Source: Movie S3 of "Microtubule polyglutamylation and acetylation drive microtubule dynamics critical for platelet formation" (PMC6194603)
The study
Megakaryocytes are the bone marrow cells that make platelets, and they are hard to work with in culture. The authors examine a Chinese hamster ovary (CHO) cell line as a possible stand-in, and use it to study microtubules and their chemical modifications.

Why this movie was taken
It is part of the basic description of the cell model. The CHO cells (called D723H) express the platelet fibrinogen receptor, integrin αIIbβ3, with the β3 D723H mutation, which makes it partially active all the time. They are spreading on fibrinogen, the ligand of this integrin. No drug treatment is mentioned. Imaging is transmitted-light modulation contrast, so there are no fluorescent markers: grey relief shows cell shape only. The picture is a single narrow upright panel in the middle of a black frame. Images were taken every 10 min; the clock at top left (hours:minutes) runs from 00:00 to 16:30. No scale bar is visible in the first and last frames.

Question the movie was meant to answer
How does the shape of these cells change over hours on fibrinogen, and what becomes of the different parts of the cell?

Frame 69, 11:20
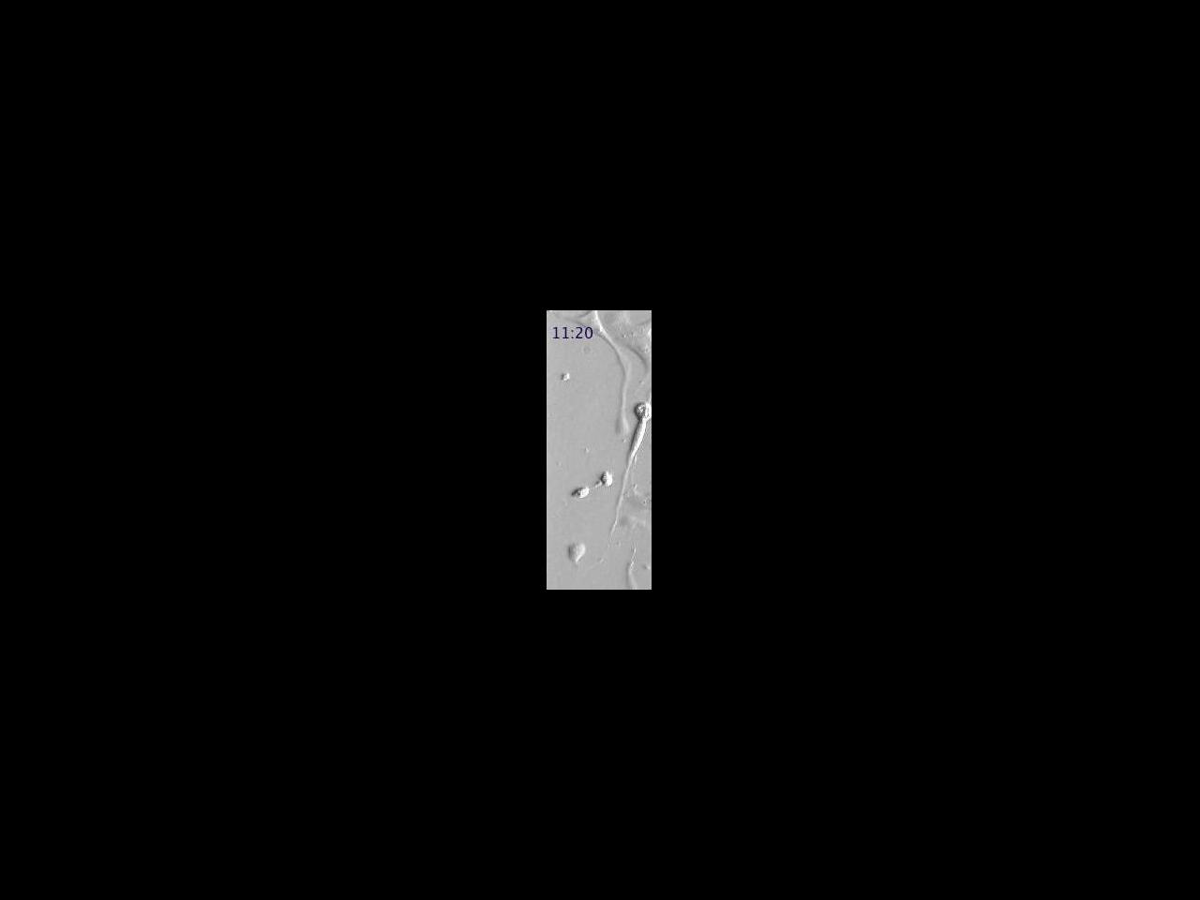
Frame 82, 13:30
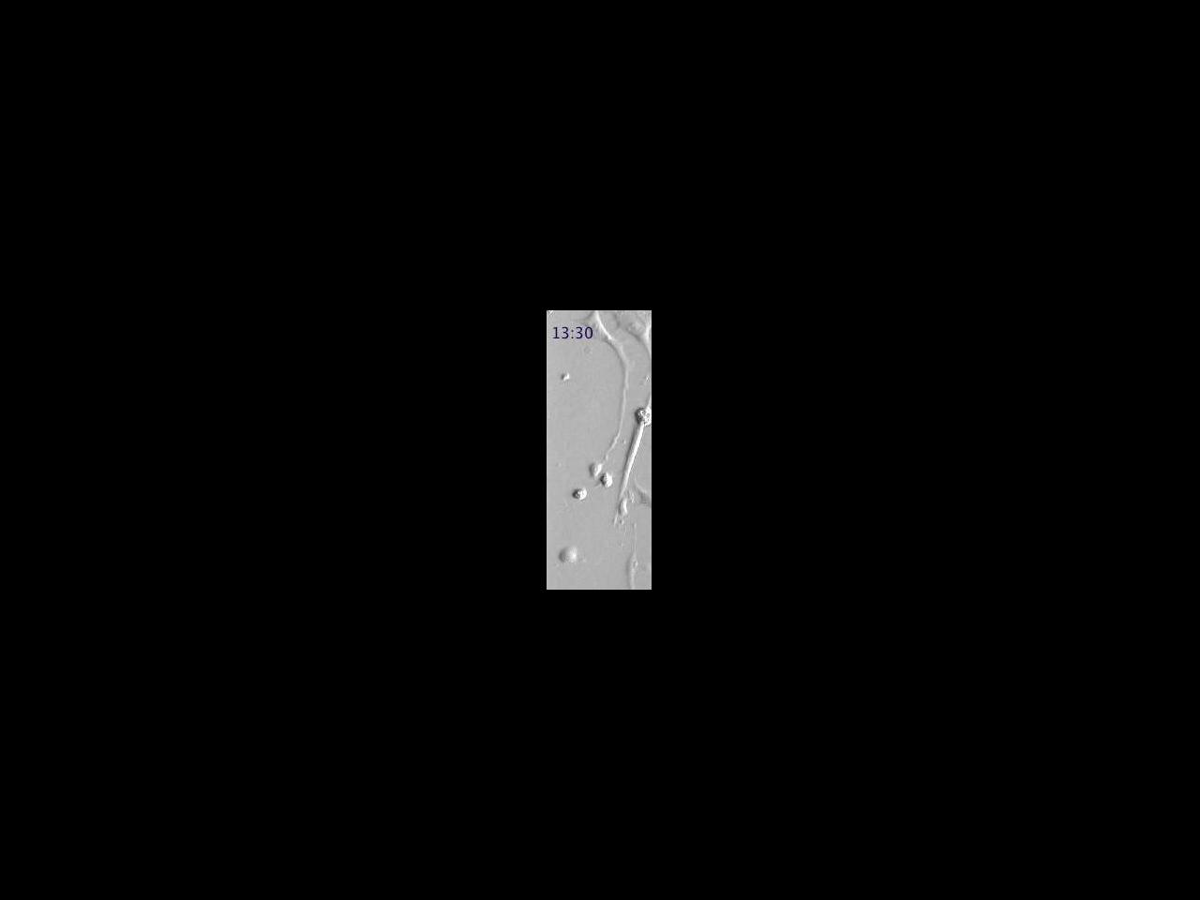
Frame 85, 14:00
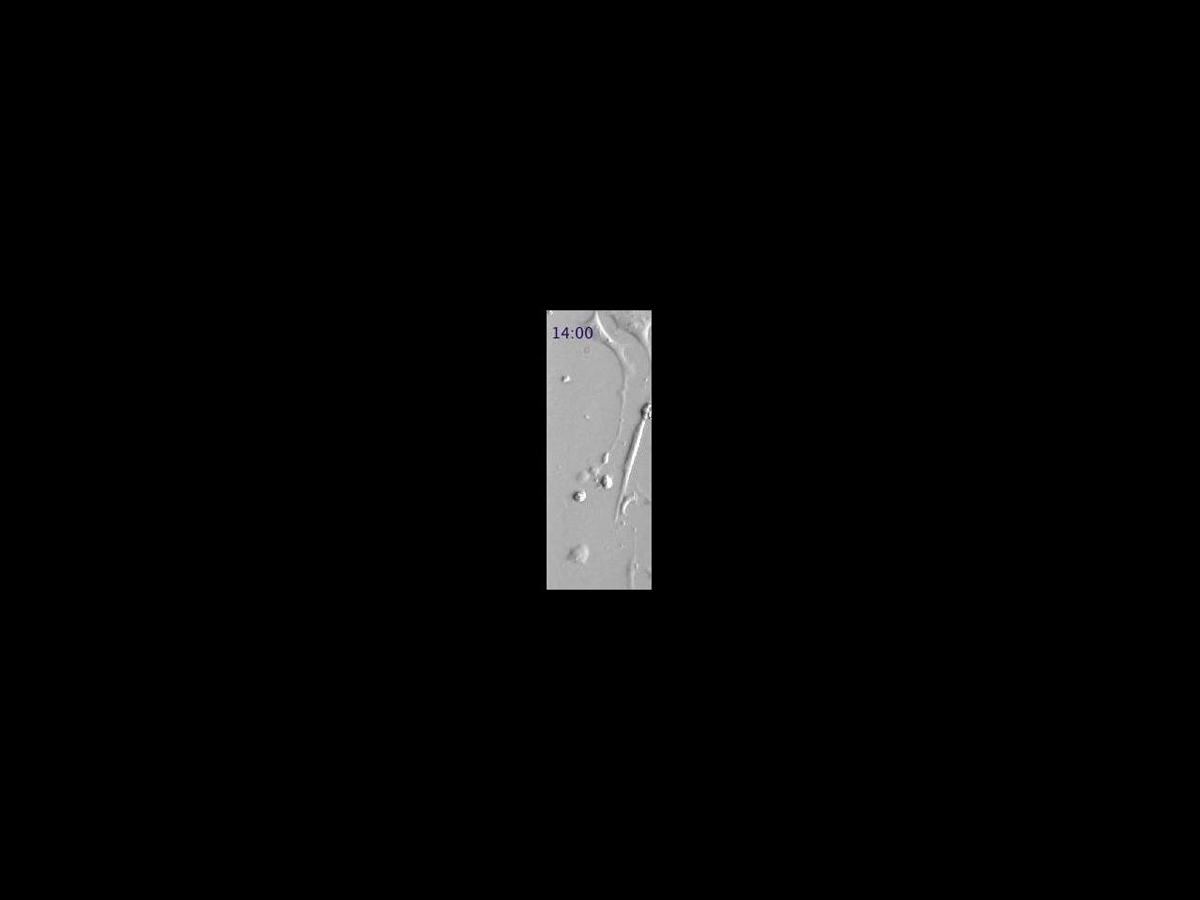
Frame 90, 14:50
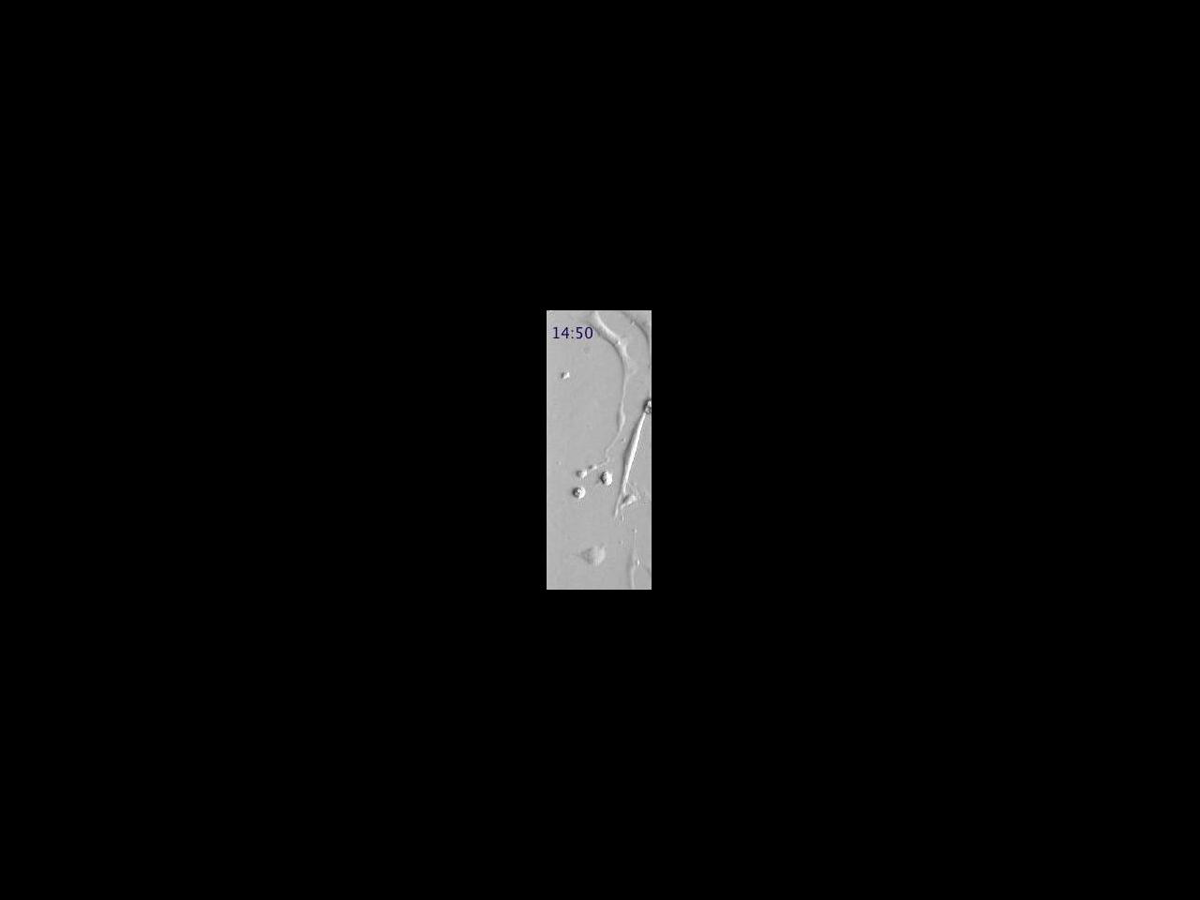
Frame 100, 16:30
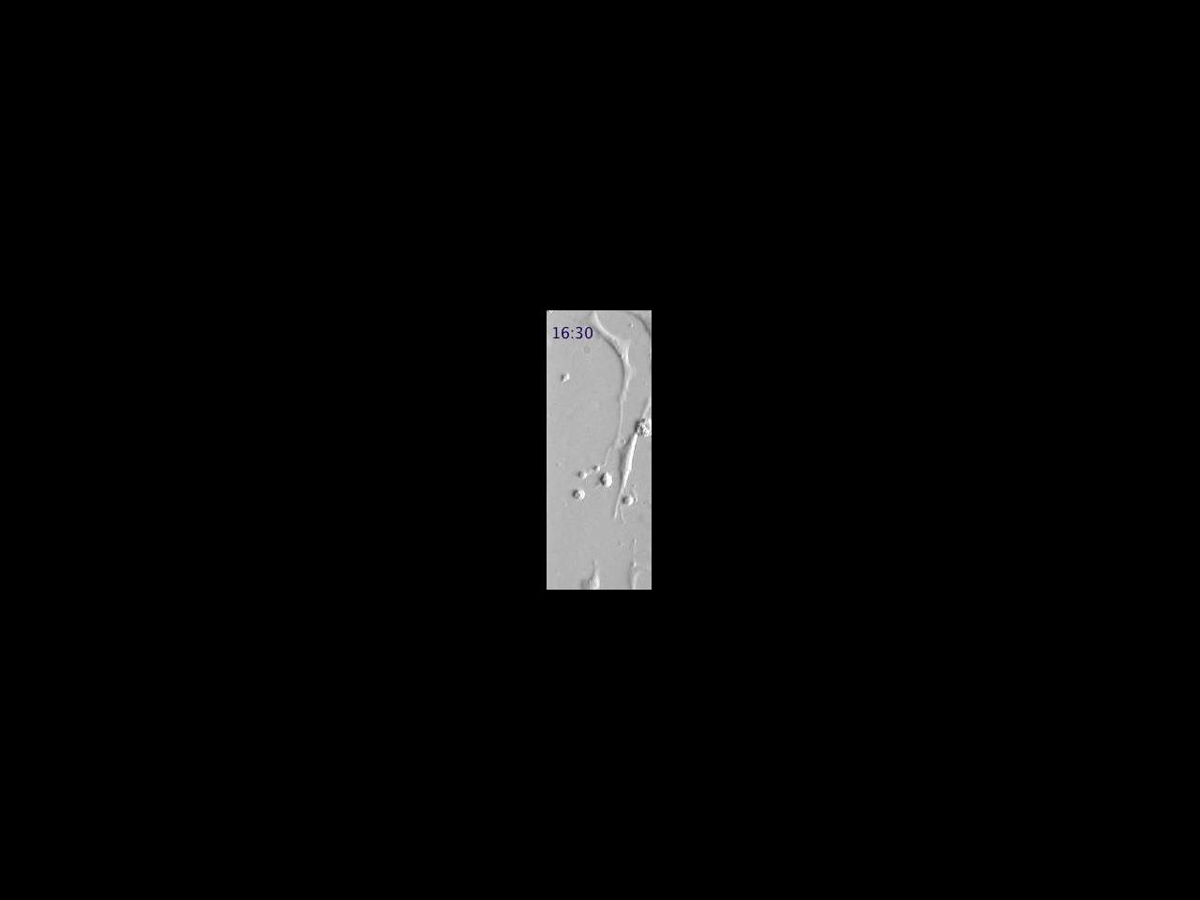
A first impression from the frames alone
The shed swelling behaves as a self-polarising, crawling unit for about five hours. Seen: after no link can be followed (about 11:00-11:20), the fragment spreads to a ragged sheet (12:40-13:10), rounds to a dome (13:30), flattens, forms a front and tail, moves toward the lower-margin process (14:30-15:00), rounds, makes a tail on another side (15:30) and crawls to the lower margin (16:30). Its spread size does not obviously dwindle. Known: anucleate keratocyte fragments can crawl, whereas platelets mainly spread. Inference: the part carries a complete actin, myosin and adhesion system with D723H integrin, so the product may be closer to a motile cytoplast than to a platelet. The swelling is large enough that a nucleus carried into it is a real alternative.

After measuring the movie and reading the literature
One shed cell fragment crawls by itself
One piece about 17 µm across, pinched off the end of a hamster cell's long arm on fibrinogen, kept its size, formed a front and a tail, turned and crawled about 28 µm in two hours, perhaps without a nucleus, while two other tip pieces in the same movie did not do so.

The movie shows a CHO cell with partially active integrin αIIbβ3 growing a long arm on fibrinogen; its tip swelling pinches off. Does the shed part then act as an independent crawling unit? What would settle its nature (DNA dye, actin or adhesion label, inhibitors, wild-type fragments) is not available, so only behaviour is tested here.

One of three tip pieces in this one movie does crawl. After registration on fixed debris it travels 27.5 µm net between 13:30 and 15:40, about 2.7 µm every 10 minutes. It goes right with a tail on the left, rounds, forms a tail on top and goes down. Dead bodies, a speck and the two other pieces move at most 1.5 µm net over the last two hours, so drift is excluded. Area does not fall.

Several measurements go against the first reading. A faint thread to the parent remains until about 12:10-12:40 and fades to near background by 13:20. At frame 81, which the authors mark with an arrow, the stretched fragment rounds and jumps. Before this there is little net travel (straightness 0.24), and the 'ragged sheet' is a stretched shape. The first two steps afterwards could still be recoil. Free crawling is thus shown for two to three hours, not five. The other two pieces do not crawl away: one stays put; one shifts to the parent's tip around its release and then stops. The only other testable movie, S2, shows no such fragment.

The best explanation is an anucleate cytoplast with working actin and adhesions. The paper's fixed severed cytoplasts have similar size, rich actin and coiled microtubules, and a labelled swelling reshapes within minutes. These are other fragments. The parent keeps a nucleus-sized bulge and the fragment shows no nuclear outline, but the pixels are coarse and the arm was thick when the swelling arose. Dependence on the D723H integrin or myosin is untested.

The paper prints this sequence as Fig. 1b and discusses only severing; I found no mention of crawling in what I read, but Figs 2, 4-6 and S2-S5 were not opened. The principle is known: platelets polarise and migrate on fibrinogen, and enucleated fibroblasts migrate. The contrast with platelets that 'mainly spread' therefore fails. This is a single new case of a known kind.

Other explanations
- Nucleus or nuclear part inside the fragment (about 15%). For: size, and thick shaft at frames 38-41. Against: late nucleus-like bulge in the parent, no outline in the fragment. Untested for lack of a DNA dye.
- Still tethered, or recoil. Before 13:20 about 60%: thread to about 12:40, stretch, jump at frame 81. After 13:30 about 8%: the fragment turns about 90° and goes down, away from the parent, and no thread is visible in averaged frames, but the ridge score is not usable after frame 84.
- Pulled by an unseen fibre or neighbouring process (about 5%). It heads towards the lower process, then turns down without visible contact.
- Passive drift or stage motion (about 1%): neighbours move at most 1.5 µm net.
- Dying fragment (about 1%): area kept and tail re-formed.

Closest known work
Nearest: PMC7666582 (opened, passages): anucleate platelets polarise and migrate on fibrinogen and monomeric fibrin; it also says that directional locomotion does not need a nucleus, citing enucleated fibroblasts and endothelial cells. Same: fragment without nucleus, fibrin(ogen) surface, polarised crawling. Differs: real platelets, far smaller. It contradicts the first reader's 'platelets mainly spread'.
- PMC7500557 (opened, passages): enucleated fibroblasts; states that polarisation and 1D/2D migration survive without a nucleus. Differs: deliberate mass enucleation, not self-shedding.
- PMC6194603 (source, opened): same movie, reported as severing.
- Abstract only, not opened: PMC4552846 (cut anucleate Dictyostelium fragments bleb), PMC13419584 (motile neutrophil cytoplasts), PMC3335122 (activated αIIbβ3 in megakaryocytes).
LEFT AS NEW: only that one piece shed by a D723H CHO arm crawled and turned for about 2-3 h, measured here.

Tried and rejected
Drift: rejected with static neighbours. Separation at 11:00-11:20: rejected with thread averages and ridge score. Ridge blanks in a check and same-time blanks in a check mostly ran over dead bodies or the fragment and are unusable; only the same-place early-frame control counts. First segmentation leaked into the frame edge and arrow; replaced in a check. Nucleus: only indirect looks, no decisive test. Other tip pieces: the small body shed by the upper process stays put over frames 88-100 (1.1 px net). The swelling of the lower process appears to come free at about 10:20-11:40, shifts up by eye (not tracked) to the parent tip by about frame 76, which could be movement or retraction, and is then still (1.8 px net at 88-100). S2 shows attached tips and small beads, no crawl.

